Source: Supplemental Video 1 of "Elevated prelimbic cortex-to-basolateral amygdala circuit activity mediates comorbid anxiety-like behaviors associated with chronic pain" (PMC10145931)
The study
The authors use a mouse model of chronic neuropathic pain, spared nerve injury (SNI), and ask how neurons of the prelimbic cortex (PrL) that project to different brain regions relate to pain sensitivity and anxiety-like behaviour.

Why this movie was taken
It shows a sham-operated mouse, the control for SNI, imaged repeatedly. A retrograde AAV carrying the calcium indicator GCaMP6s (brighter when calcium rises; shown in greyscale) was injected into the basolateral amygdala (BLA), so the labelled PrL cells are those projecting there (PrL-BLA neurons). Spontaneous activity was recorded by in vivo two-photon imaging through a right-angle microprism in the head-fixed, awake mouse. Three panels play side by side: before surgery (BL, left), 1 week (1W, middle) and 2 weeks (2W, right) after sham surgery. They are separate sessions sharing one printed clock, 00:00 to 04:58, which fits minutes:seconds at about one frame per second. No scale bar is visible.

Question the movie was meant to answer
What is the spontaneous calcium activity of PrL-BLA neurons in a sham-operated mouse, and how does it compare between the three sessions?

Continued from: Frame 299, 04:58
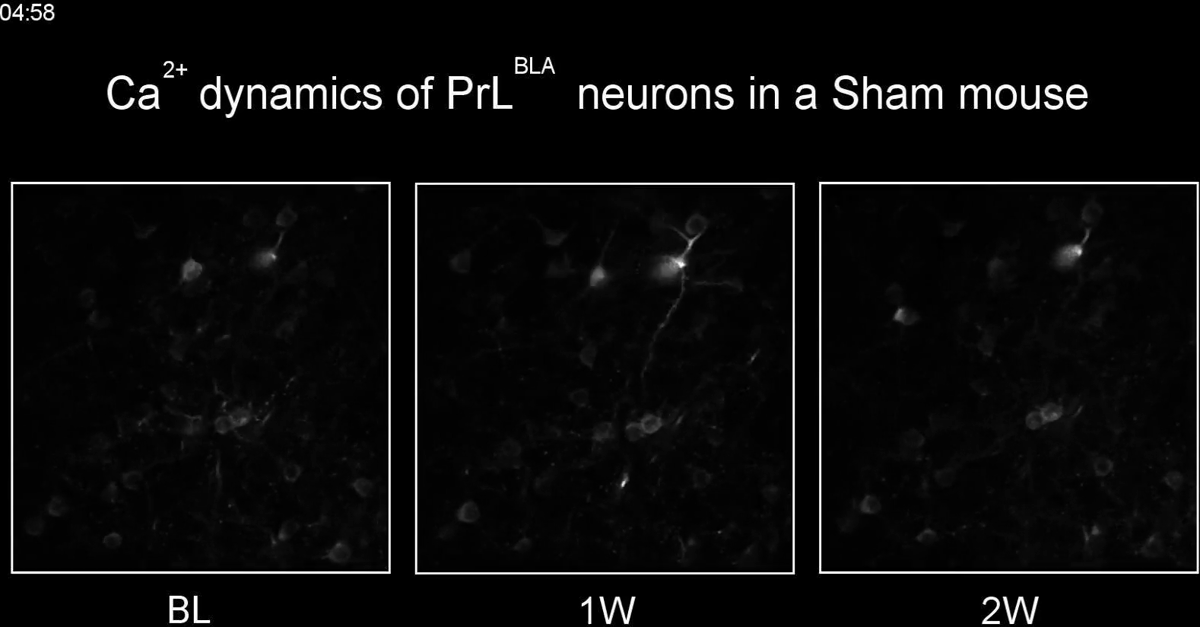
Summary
Prelimbic neurons projecting to the amygdala fire sparsely and mostly in turn. GCaMP6s brightens as calcium enters, probably during bursts, and dims within seconds as it is cleared. Many of the same cells recur across sessions. The 1-week upper-edge neuron starts with bright dendrites (00:00), dims within a second or two and bursts again at 02:19. The long-dendrite neuron fills its soma, forked dendrite and descending process at 2 weeks (02:27) and at 1 week (04:06, 04:58). Branches around the central cluster light repeatedly with a ring-shaped soma in every session (1 week 01:30, 2 weeks 02:53, baseline 03:57). A second baseline arbor, with a thick oblique process, is lit at 00:44 and 04:43. Some losses of signal are not silence: at baseline (about 01:49-02:05, 02:26-02:44, 03:17-03:34) and late at 2 weeks (from 04:44) the tissue probably shifts slightly in depth, and the upper-edge soma drops below its resting level.

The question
Partly answered. Spontaneous activity in this sham mouse is sparse, asynchronous and recurrent at baseline, 1 week and 2 weeks, with no overall rise or fall. Outside the displaced periods, the upper-edge neuron gives about six transients a minute in every session, the ring-shaped soma's position about five to seven, and the oblique process below the cluster about three to four. The share of the field active at any moment is similar, if anything slightly lower after surgery (about 0.36, 0.32 and 0.27 per cent). Single cells differ: the soma beside the long-dendrite neuron is most frequently active at 2 weeks, and the long-dendrite neuron bursts strongly at 1 and 2 weeks but not at baseline. In the study's companion movie of one nerve-injured mouse, the same share rises almost threefold from baseline to 2 weeks, so a large change would have shown here. The limits are one mouse for five minutes per session, focus shifts that hide cells, and display scaling that may differ. Modest changes in rate or amplitude cannot be excluded.

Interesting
1. The left-hand soma is strongly bright in about half of the displaced baseline frames but only about 3 per cent of the others, and it fires its largest 2-week burst while displaced (04:55). It returns to rest within these periods and its dendrites light up, so a shift alone does not explain it. It may respond to movement or arousal. I am confident of the association at baseline, less of the cause, because behaviour was not recorded and some flares (baseline 03:01, 1 week 02:18) come without a clear shift. Simultaneous tracking of running and pupil, with a second structural label, would test it.

2. A short oblique process below the cluster flares in all sessions without a clearly lit parent soma (baseline 00:03, 2 weeks 01:08, 1 week 04:58). It could carry local dendritic spikes, or its soma may lie out of plane. Confidence in a local event is low; volumetric imaging and tracing would distinguish these.

3. The two clustered somata stay visible but almost steady while neighbours fire, apart from rare transients of a second or so (left soma: 1 week 00:00 and 03:34, 2 weeks 01:44; right soma: 1 week 02:19). They may be rarely active, have high sensor expression, or have raised resting calcium. I am confident they are mostly steady, not why. Lifetime imaging of a suitable calcium sensor, or targeted patch recording, could separate these.

